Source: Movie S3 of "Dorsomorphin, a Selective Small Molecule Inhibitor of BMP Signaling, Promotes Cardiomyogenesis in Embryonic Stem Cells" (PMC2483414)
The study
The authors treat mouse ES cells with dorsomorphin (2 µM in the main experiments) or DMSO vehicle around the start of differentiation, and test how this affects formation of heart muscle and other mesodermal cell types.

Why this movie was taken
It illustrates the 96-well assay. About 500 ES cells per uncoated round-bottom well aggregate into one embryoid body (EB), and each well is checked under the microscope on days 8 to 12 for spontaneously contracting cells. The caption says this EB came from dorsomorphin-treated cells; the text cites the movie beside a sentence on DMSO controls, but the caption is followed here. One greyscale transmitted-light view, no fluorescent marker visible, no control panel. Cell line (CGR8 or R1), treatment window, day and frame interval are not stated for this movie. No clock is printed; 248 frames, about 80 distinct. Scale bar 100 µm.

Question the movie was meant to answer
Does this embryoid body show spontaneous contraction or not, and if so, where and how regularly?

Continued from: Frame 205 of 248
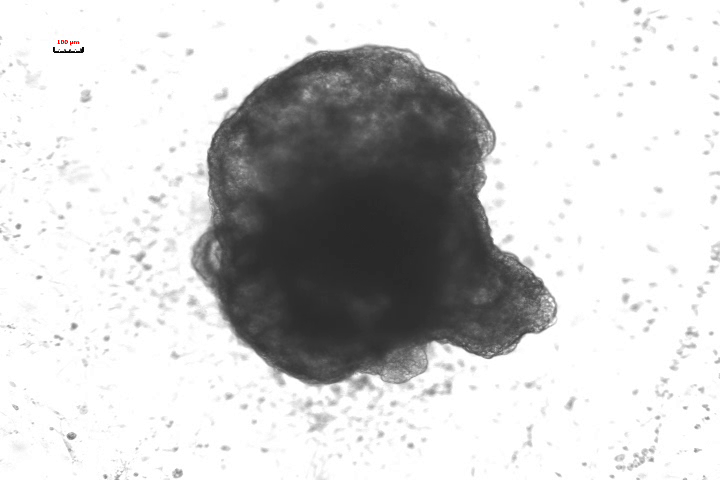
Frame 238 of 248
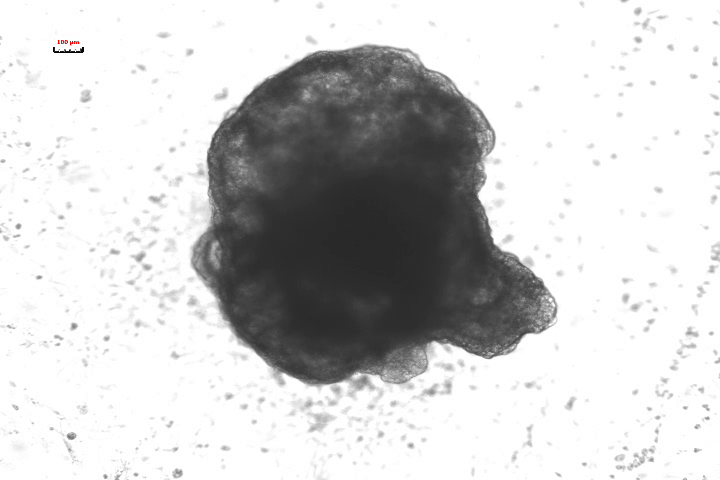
The embryoid body rests after its fifth contraction, and a sixth large pull has not visibly begun. The bulge and dome creep back over their last 2 µm in the first images, and the contractile group then keeps no visible residual shortening.

The weak second movement returns: at frame 225, about 27 frames after the fifth onset, the lobe slips roughly 0.6 µm toward the main mass along its neck for one distinct image. Its steady delay points to a second, much weaker source linked to the main rhythm, so the contractile tissue does not act as a single unit that fires together or not at all. A small muscle group excited late through poor coupling would do this, as would a separate pacemaker entrained by the first. In human iPSC cardiomyocyte clusters, too, calcium spikes are not always synchronised between regions (PMC4710702).

About 40 frames have passed since the last onset, so this is only the early edge of the predicted window and the silence does not yet suggest slowing. A pull by about frame 243 would keep the near-regular rhythm; continued rest to the end of the movie would mean a lengthened or skipped cycle.

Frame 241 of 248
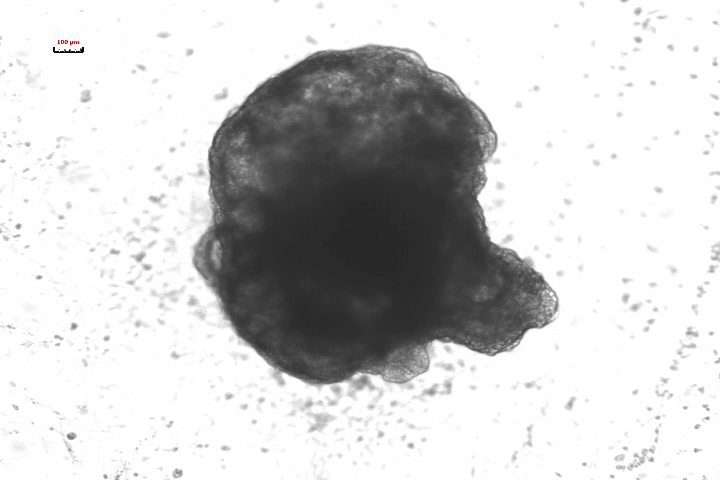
The embryoid body contracts a sixth time, at the late edge of the predicted window, so the preceding silence was an ordinary pause and not a skipped cycle. The cleft tissue at the lobe base draws inward by roughly 10-15 µm, the large lobe swings about 17 µm toward the main mass, and the bulge across the cleft moves about 9 µm outward and toward the lobe. The far margin, its pouch and the translucent lobule follow by 4-5 µm, probably towed, while the loose cells stay put.

The onsets are now about 40, 40, 43, 40 and 43 frames apart. Part of this scatter is sparse sampling, but perhaps not all. The fifth and sixth beats were caught at much the same moments in the twitch as the first and second, yet lie 43 frames apart and not 40. If the images are evenly spaced in real time, the cycle has lengthened by a few per cent, from slight pacemaker slowing or jitter. The same coupled group, probably cardiomyocytes, therefore appears to fire spontaneously and near-regularly. Recoil is not yet seen, and without a control the beating cannot be credited to dorsomorphin.

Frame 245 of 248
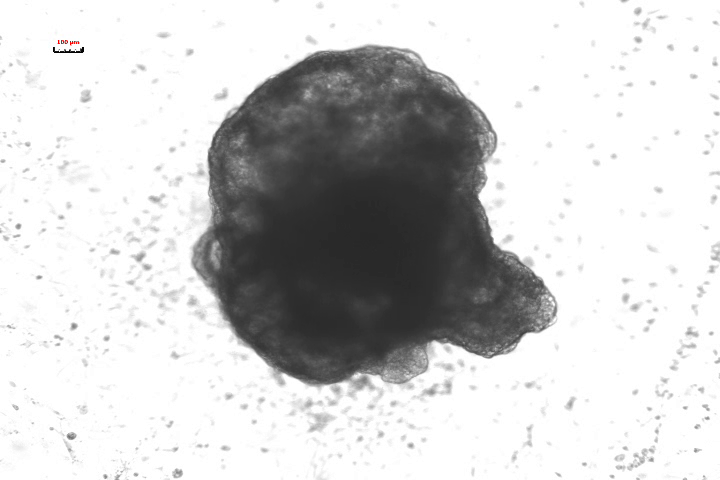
The embryoid body relaxes from its sixth contraction, so all six large pulls have been followed by a recoil. The large lobe drops about 15 µm away from the main mass and the cleft tissue at its base springs back almost to rest, while the far pouch and translucent lobule slip back by 3-4 µm and the loose cells stay put. The bulge across the cleft still holds most of its displacement, about 8 of 9 µm, so complete relaxation is not yet shown. This again supports the lobe-first order, probably because calcium clearance lets the muscle go quickly while thicker tissue lags, although later release by some muscle cells remains possible.

The movie's question is therefore answered: this body contracts spontaneously at a main site near the lobe base, about every 40-43 frames, with a far weaker movement of the lobe between the large beats. Coupled cardiomyocytes are the likely source, but marker staining would be needed to identify them, and the rate in real time and dorsomorphin's effect remain open.

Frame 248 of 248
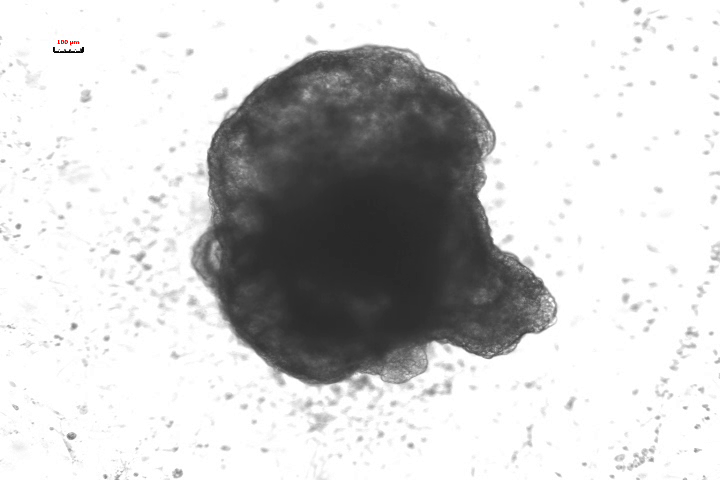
The embryoid body finishes relaxing from its sixth contraction, and the main mass is the last part to return. The bulge across the cleft retreats by about 6 µm and the dome behind it by about 5 µm, to within 1-2 µm of rest, while the large lobe gives up its last 2 µm, the far pouch and lobule about 1 µm, and the loose cells hold still. The lobe had therefore mostly recoiled by frame 245, so this beat completes the lobe-first order seen in all the others.

The contractile cells at the lobe base, probably cardiomyocytes, had apparently released most of their force by then. The late movement is probably viscoelastic return of the thick tissue behind the bulge, although muscle cells releasing later could do the same. No new pull begins, as expected so soon after firing.

The movie ends before the next pause can be followed, so whether the rhythm persists is unknown. Six contraction-relaxation cycles at the same site still support local, near-regular spontaneous beating in this dorsomorphin-treated body.

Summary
This embryoid body grew from about 500 aggregated ES cells into a cohesive mass roughly 1 mm across, with an opaque core, a scalloped outer layer, a large lobe and a cyst-like pouch. It made no large pull until after frame 31, then contracted at frames 35, 75, 115, 158, 198 and 241. Each time it folded like a hinge: the lobe tip swung 15-18 µm toward the main mass, cleft tissue at the lobe base drew inward by about 10-15 µm, and the bulge and dome across the cleft moved 7-12 µm outward and toward the lobe. The lobe and cleft recoiled within about one distinct image; the main mass returned later and was nearly home by frames 41, 81, 121, 165, 205 and 248.

Probably a pacemaker cell reaches threshold, gap junctions spread the excitation, and calcium release shortens the sarcomeres of a coupled cardiomyocyte group. Calcium clearance then lets the muscle relax and the surrounding tissue spring back. Loose cells stayed in place, which argues against drift.

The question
Yes, this embryoid body contracts spontaneously, and the movie shows this clearly. Tissue is compressed most at the cleft beside the lobe base; the far margin and pouch follow by 4-6 µm and mostly seem towed. Six onsets lie 40-43 frames apart, so beating is near-regular. Allowing for where each beat was sampled, the cycle may lengthen slightly, from about 40 to about 42 frames, if images are evenly spaced. Comparing frame 198 with 121 or 248 shows the contracted and relaxed states.

Location is only partly answered, because the source could lie deeper in the opaque core. Rate in beats per minute is unknown without a frame interval. Cardiomyocyte identity is inferred: in another mouse ES line, all rhythmically contracting cells expressed an MHCα reporter (PMC2958120), but there is no marker here. Without a control, one body cannot show dorsomorphin's effect.

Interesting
The main mass peaked and returned after the lobe in every beat, most clearly at frames 38, 118, 201 and 245, when the lobe and cleft were nearly home but the bulge was still 8-10 µm out. Thick tissue may lag viscoelastically, or some muscle on that side may contract and release later. I am confident of the order and unsure of its cause. Faster imaging with a calcium reporter would separate the two.

The pauses hold a second, tiny movement. At frames 61, 101, 141 and 225, and more weakly at 185, the lobe slipped 0.3-0.8 µm toward the main mass along its neck for about one image, 26-27 frames after each large onset, while loose cells stayed still. The fixed delay and different direction suggest a small muscle group excited late, or a second pacemaker entrained by the first, more than an after-contraction of the main group. I am fairly sure the movement is real and unsure of its source. Calcium imaging during partial gap-junction block should test it: a late-driven group should fall silent, whereas a second pacemaker should keep firing out of step.

The translucent lobule lies about 0.5 mm from the main beating cleft but only about 0.1 mm from the underside of the lobe's neck. If it is endoderm, its signals might have favoured cardiac differentiation nearby, since medium from extraembryonic endoderm cells raises the share of mouse embryoid bodies that beat (PMC2958120). This is speculative from one body. Staining for SOX17 or AFP with cardiac troponin T across many bodies would test the association, and removing endoderm early would test cause.

